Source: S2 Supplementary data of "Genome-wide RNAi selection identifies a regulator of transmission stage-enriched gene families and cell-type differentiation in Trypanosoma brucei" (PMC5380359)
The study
The authors look for molecules that repress transmission-stage (stumpy-form) transcripts in this parasite, which alternates between mammalian blood and the tsetse fly. They study one candidate, REG9.1, which has a predicted RNA-binding motif, by depleting or overexpressing it in different life-cycle stages.

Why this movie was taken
To test REG9.1 depletion in the insect-midgut (procyclic) form, the AnTat1.1 90:13 REG9.1 RNAi line was differentiated from bloodstream forms with cis aconitate, established as procyclic forms in culture (SDM79 with GlcNAc, 27°C), and then induced to silence REG9.1 (tetracycline in the text, DOX in the caption). This movie shows the induced cells; a companion movie (S1) shows uninduced cells. It is a single transmitted-light field, with no fluorescent marker, printed clock or scale bar. Time after induction, frame interval, objective and scale are not stated for the movie.

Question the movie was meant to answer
How do procyclic trypanosomes move when REG9.1 knockdown is induced?

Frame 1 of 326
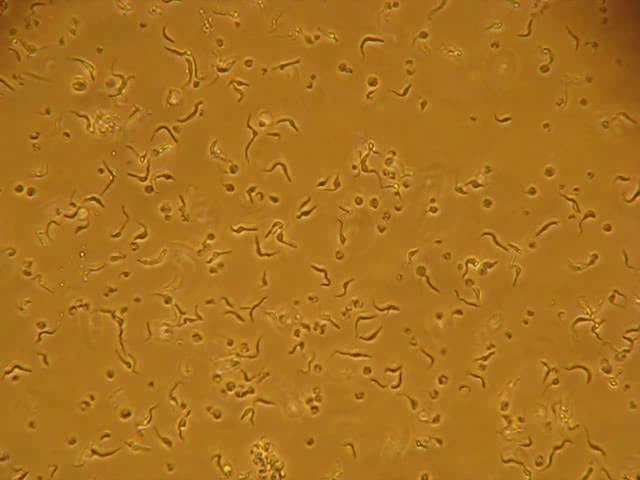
These are procyclic *Trypanosoma brucei*, the tsetse midgut form, each normally a slender cell held in shape by a subpellicular microtubule corset. A single flagellum emerges near the posterior and runs along the body, attached to it, to a free anterior tip. In work on normal cells, dynein-driven waves start mostly at that tip and travel toward the base, pulling the cell forward flagellum-first while the attached body twists and bends; occasional base-to-tip beats reorient it (PMC9536576). Here RNAi has been induced against REG9.1, a predicted RNA-binding protein, so the movie asks whether losing a regulator of transcripts leaves this motor machinery able to propel the cells.

The population is already mixed. Many trypanosomes keep elongated bodies, caught curved, S-shaped or sharply kinked, as an attached flagellum might bend them, but one frame cannot separate beating from a fixed posture. Among them lie many small round, dark bodies, some carrying a thin tail, and granular clumps that could be broken-down cells or tangles of living ones. The round forms are probably cells that have lost their elongated shape, through stress, death or faulty division, though debris left from differentiation could contribute. They make up about a quarter of the dark bodies here against about a tenth in the uninduced companion field, so they accompany induction, but one field each cannot show that REG9.1 loss causes them.

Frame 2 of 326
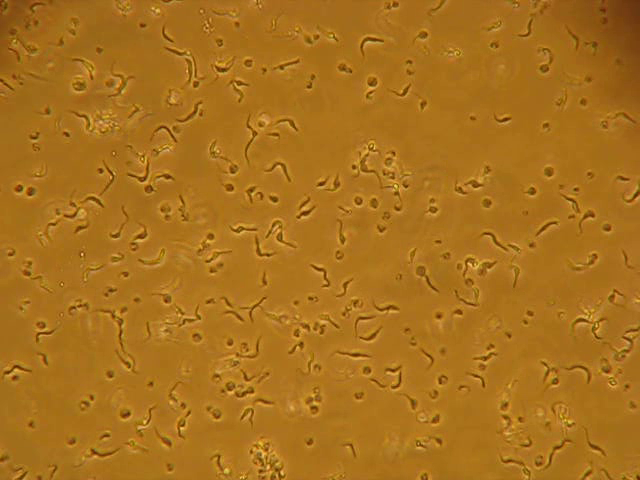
At least some of these trypanosomes have working flagellar motors. Left of centre, a slender cell goes from a smooth arch to a stepped, S-like bend, and another, beside a round body, changes from a shallow wave to a sharp hook. Both stay essentially in place. Bending that changes while the cell keeps its position fits dynein sliding the axoneme's doublets, with the attached flagellum passing the bend to the body. Passive drift would more likely carry the cell along without reshaping it.

Most other elongated cells, the round bodies and the branched chain of touching cells hold almost the same shape and position. These may be immobile, stuck to the surface or to neighbours, or simply beating too little to show over one unstated interval. So the contorted postures noted earlier are active in a few cells and unresolved in the rest. One step cannot show whether beating becomes forward swimming, or whether REG9.1 loss limits it.

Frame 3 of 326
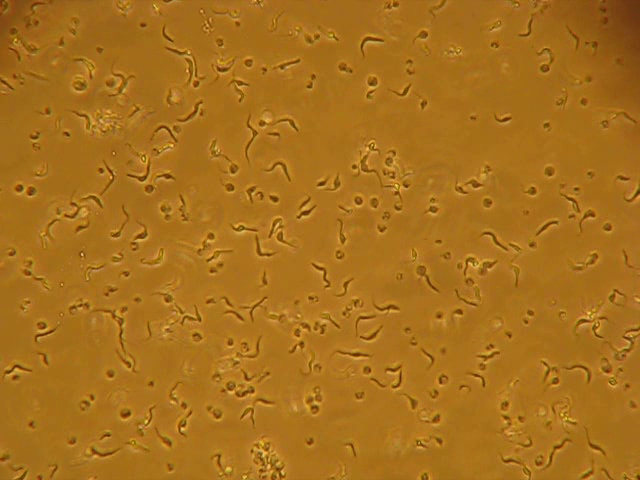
A few trypanosomes keep beating in place. The hooked cell beside a round body partly opens its bend, having tightened it over the previous interval. A curved cell above it goes from a smooth crescent to a sharper elbow, and a cell by the granular clump shifts the arms of its V. Bends that form and then relax fit repeated flagellar beating better than a locked posture. Dynein activity probably persists in these cells, although two steps cannot give beat frequency or wave direction.

None of these cells makes an obvious forward run. Surface adhesion, tangling with neighbours, or poorly coordinated waves could each stop bending from becoming travel, and so could an interval too short to show it. The round bodies and the chain of touching cells hold nearly the same positions, so there is little sign of bulk flow carrying the population.

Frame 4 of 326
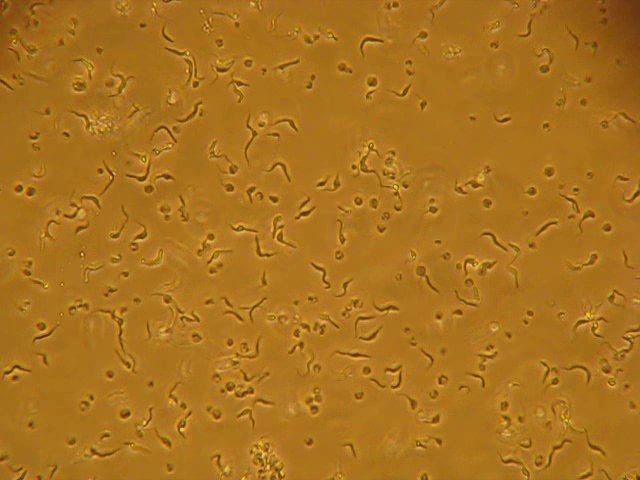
A subset of trypanosomes keeps beating, and some of that motion probably takes cells out of the focal plane. Beside the granular clump at lower left, a cell folded like an N lowers and shortens its upright arm. Next to it, a long, pale curved cell or flagellum resolves where there was only a blur. It may have swung into focus as its body rolled or bent, which suits the helical, three-dimensional beat known from normal trypanosomes, but a nearby cell could also have moved in.

Further left, a wavy cell beside a pair of round bodies straightens, and the upper cell of a touching pair tightens from an open arch into a C. Neighbours change differently over the same interval, so each cell's own axonemal dynein is a likelier driver than shared flow.

The round bodies and most elongated cells stay put, and no clear forward run appears. Out-of-plane bending means the apparently still fraction may be overestimated.

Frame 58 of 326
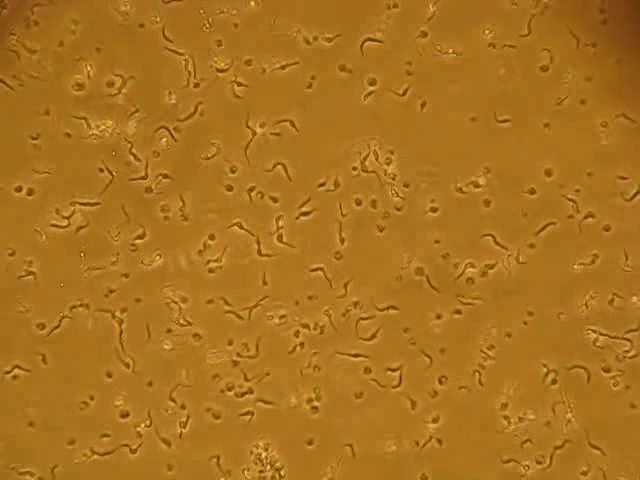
A few trypanosomes do turn beating into travel. The hooked cell beside a round body at lower left has swum about half a body length, leading with one thin end. Bends form at that leading end, one about every seven frames in a clear stretch, and run back toward the tail; the thin end is probably the flagellar tip, so this is the normal tip-to-base wave. Near the upper right, another cell leaves the tip of a stationary one and moves about a body length away.

Most cells do neither. About a quarter of the elongated cells change shape clearly within 30 frames, while nearly half hold the same kinks, including the arch at upper centre and the L-shaped cell left of centre, and most round bodies stay put. A beating cell should have shown another bend phase by now, so these postures are probably fixed, in dead, arrested or firmly stuck cells.

Others reshape in place: an arched cell at left has straightened and an S-shaped cell near centre has become a hook. The star-like cluster at right has been drawn into a long tangle, so active flagella may be pulling on attached neighbours.

Dynein-driven propulsion therefore survives in some induced cells, but few use it.

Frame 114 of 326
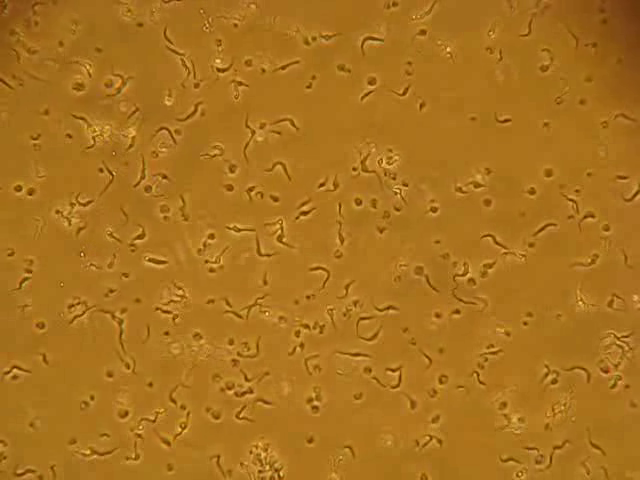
Beating trypanosomes mostly rearrange the cells they touch, while the lower-left swimmer keeps advancing. It has covered nearly another body length and now lies against a row of small round bodies beside the branched chain. Those bodies and the chain hold their places as it works along them, so it slides past its neighbours without dragging them.

Elsewhere, contact holds active cells. The tangle at the right edge has gone from a long branching strand to a compact, ringed knot, and cells at far left that lay side by side are now a tighter cluster. Flagella pulling on neighbours while cells stay joined would do this. The joins could be sticky surfaces, caught flagella or daughters that failed to separate, and this view cannot tell them apart.

Single cells still bend in place: one near centre has gone from a stepped bend to a rounded hook, and a stout arched cell left of centre has straightened. Right of centre, a pale cell or flagellum flickers between shapes beside a stationary elongated cell, so its axonemal dynein is probably cycling quickly.

Many other kinked cells and most round bodies are unchanged, strengthening the case for a large inactive or stuck fraction.

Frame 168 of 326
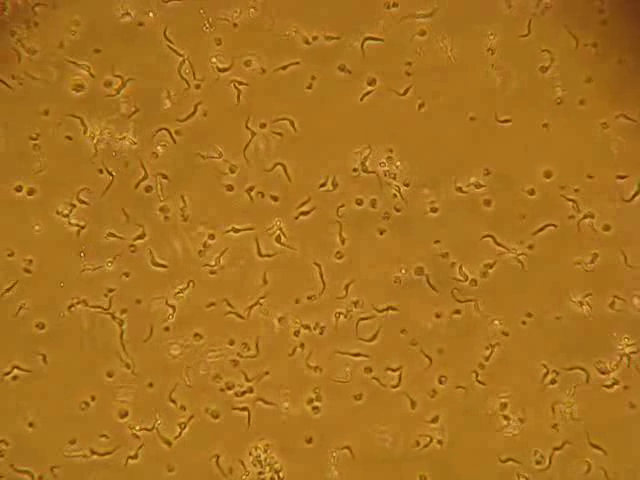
Flagellar beating continues in a minority of trypanosomes, and the lower-left swimmer is now passing between the row of round bodies and the side arm of the branched chain. In this frame it lies almost in line with that arm and bends sharply, so it looks like part of the chain. Yet the arm, the long lower strand and the round bodies have kept their shapes and places, while the swimmer has advanced a little over half a body length since the last note. Its flagellum is therefore carrying it through contacts that do not hold it, which argues against uniformly sticky surfaces.

The ringed knot at the right edge has opened into spread-out arms, so these tangles loosen as well as tighten. That favours caught flagella or reversible stickiness over failed daughter separation there, without excluding it. A granular clump left of centre, beyond the chain, has resolved into two elongated, wavy bodies, so at least some such clumps are beating cells blurred together.

The hooked cell near centre has straightened and a straight cell at left has bent, while many kinked cells and round bodies remain unchanged.

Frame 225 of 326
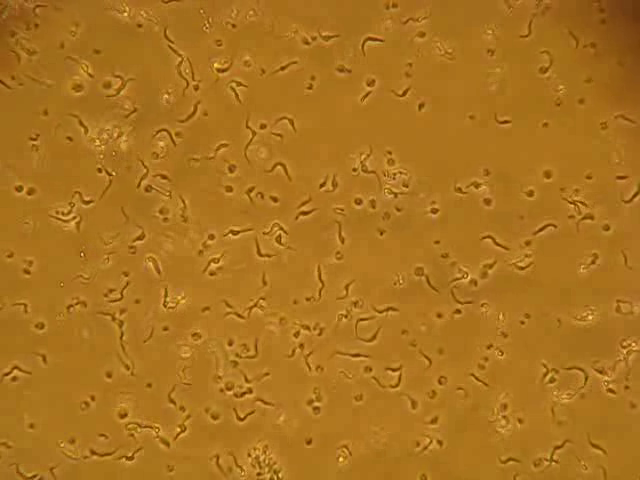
Two trypanosomes are travelling through their neighbours. The lower-left swimmer has left the branched chain by about another half body length and now lies beside small dark bodies above it; the chain keeps its side arm and its long lower strand, so a passing cell has moved on and no lasting joint has broken. Near the right side, a slender beating cell, out in the open at the start of this interval, has crossed a stationary curved cell and now lies over a second stationary pair, making them look like a branched cluster. Neither resting group is dragged along, so these contacts are weak enough for an active flagellum to overcome.

Right of centre, a beating cell goes from a V to a shallow crescent within a few frames, beside an elongated neighbour that has barely changed. Having lain across that neighbour's end, it now sits just clear of it, so its own axonemal dynein is probably driving the motion. Further right, a star-shaped blur has flattened without leaving its site, so sustained beating there yields little travel.

Most round bodies and many kinked cells remain fixed. Since active cells can slip free of their contacts, adhesion alone is a weaker explanation for the still ones.

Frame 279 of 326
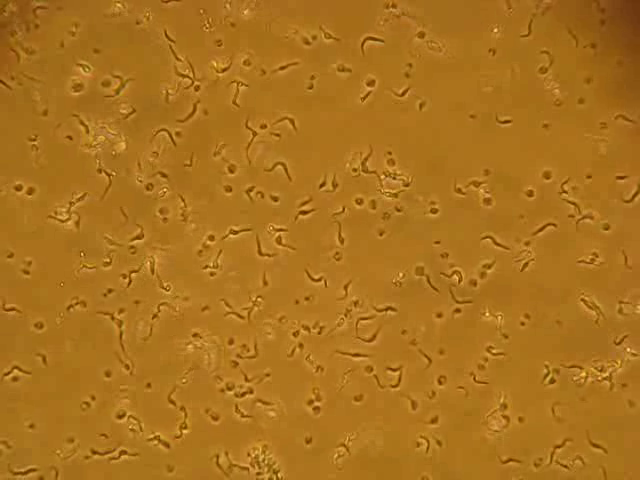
Beating trypanosomes are still remodelling their clusters, and the largest change is now aggregation. At lower right, beating tangles have closed in from two sides on the motionless arched cell, and together they form one dense knot. The arched cell's curve can still be made out within it, so active cells have overrun it without visibly bending it. The knot's interior shifts from frame to frame, so flagella are probably pulling on one another inside. Entanglement or surface stickiness would hold such a group in place however well each motor works.

Elsewhere, motile cells move off. At right, the slender traveller has passed beyond the upper end of the stationary pair, so the branched cluster has become a strand with the traveller at its tip. The lower-left swimmer has gained most of another body length and is nearing a pale, spindle-shaped cell. The flattened blur at right has resolved into two or three elongated cells side by side, perhaps tangled or incompletely divided. The beating cell right of centre flickers at nearly the same site.

The upper-centre arch, the L-shaped cell, the branched chain and most round bodies remain unchanged, reinforcing the stuck or inactive class.

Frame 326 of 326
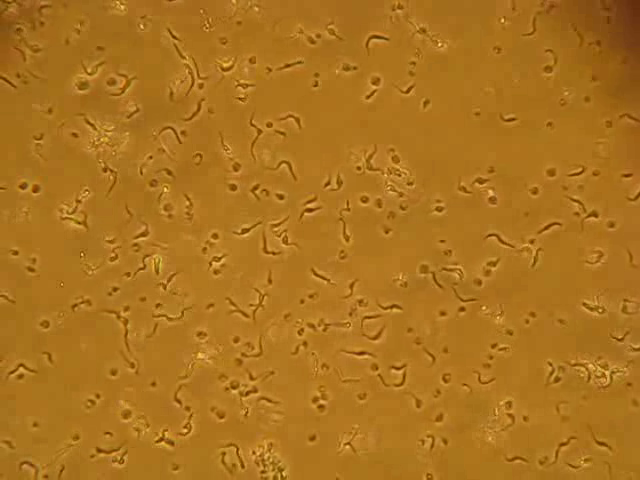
To the end, the active trypanosomes' motors work, but contact can stop their travel. The lower-left swimmer, after crossing about three body lengths in the movie, has slowed: its leading end lies against the spindle-shaped cell while bends still run along its body, so beating continues without much advance. Beside the branched chain, a long cell sweeps from a straight arm to a wavy one with an upturned end while its neighbour stays nearly still. Its near end sometimes meets and sometimes clears that neighbour, so loose contact is likelier than daughters still joined.

The traveller at right has moved clear of the stationary pair and now lies as a crescent well beyond it, about three body lengths from where it first appeared. The dense knot persists. The upper-centre arch, L-shaped cell and most round bodies shift together slightly, as field drift would do, without reshaping.

Induced cells can therefore beat with a normal-looking wave and sometimes swim, but only about a quarter beat clearly within 30 frames. In the uninduced companion field nearly all elongated cells do, though most of those also stay near one place and form tangles. The clearest difference is thus how many cells beat, with REG9.1 loss or poor health as possible causes.

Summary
Procyclic *T. brucei* normally swims by dynein-driven bending of a flagellum attached along its body. Here, after REG9.1 RNAi induction, the population is split. About a quarter of the elongated trypanosomes change shape clearly within any 30 frames, from frames 2-4 to the end, so axonemal dynein works in them. Nearly half hold fixed kinks over the same windows, and several, including the upper-centre arch, keep them from frame 1 to 326; those cells are dead, arrested or firmly stuck. Most active cells bend in place or pull on neighbours: the cluster at the right edge was branched in frame 3, a knot by 114 and open arms by 168, and a dense knot formed lower right around frames 262-279, overrunning a motionless arched cell. A few travel. One swims about three body lengths from lower left toward the centre, passing a row of round bodies and a branched chain around frames 90-174 without dragging them, then stalls against another cell after about frame 300. Another crosses stationary cells at right between about frames 168 and 326, and a third moves off near the upper right by frame 58. The kymograph line misses these tracks. The late shared shift is field drift.

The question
Mostly answered for this field. Induced cells move mainly by bending, pivoting and tugging on neighbours; many do not move, and a few swim slowly and persistently. In the swimmer at lower left, bends form at the leading end and run to the tail, one about every seven frames in a clear stretch, so the usual tip-to-base wave is probably intact. In the uninduced movie nearly all elongated cells beat within 30 frames, although most also stay near one place, a few travel and tangles form. The visible difference is therefore a smaller beating fraction, with more round bodies, after induction. Speed and frequency in real units cannot be given without the frame interval and scale. One field each cannot show that REG9.1 loss is the cause or separate a motility defect from dying cells; that needs replicate fields, viability staining and confirmed knockdown.

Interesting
1. Trypanosome clusters tighten and loosen (right edge, frames 3-225), yet single swimmers slip past stationary cells (frames 90-326). This points to caught flagella or weak, reversible stickiness. Tangles also occur in the uninduced field, so they need not come from knockdown. I am confident of the remodelling, not its cause. Surface-protein staining and dilution or gentle shear, in induced and uninduced cells, would test it.

2. Round bodies, some tailed, accompany elongated cells from frame 1, at about a quarter of dark bodies against about a tenth in the uninduced field. They could be dying cells, failed divisions or differentiation leftovers. Their presence is clear; their identity is uncertain. Viability dye, DNA staining for nucleus and kinetoplast counts, and tubulin staining through an induction time course would separate these.

3. Many elongated cells keep an exact bend for the whole movie. A cell held only by contact should still beat, as cells in the knots do, so silent or failed motors, or death, are likelier than tethering for most of them. In procyclic cells, knockdown of an inner-arm dynein component gave immotile cells and clusters with some entangled flagella (PMC4640498), so a motor defect could also add to the tangles. My confidence is moderate that these cells are inactive and low on why. ATP or membrane-potential measurements with viability dye, and detergent-extracted cells reactivated with ATP, would separate dead cells from faulty axonemes.

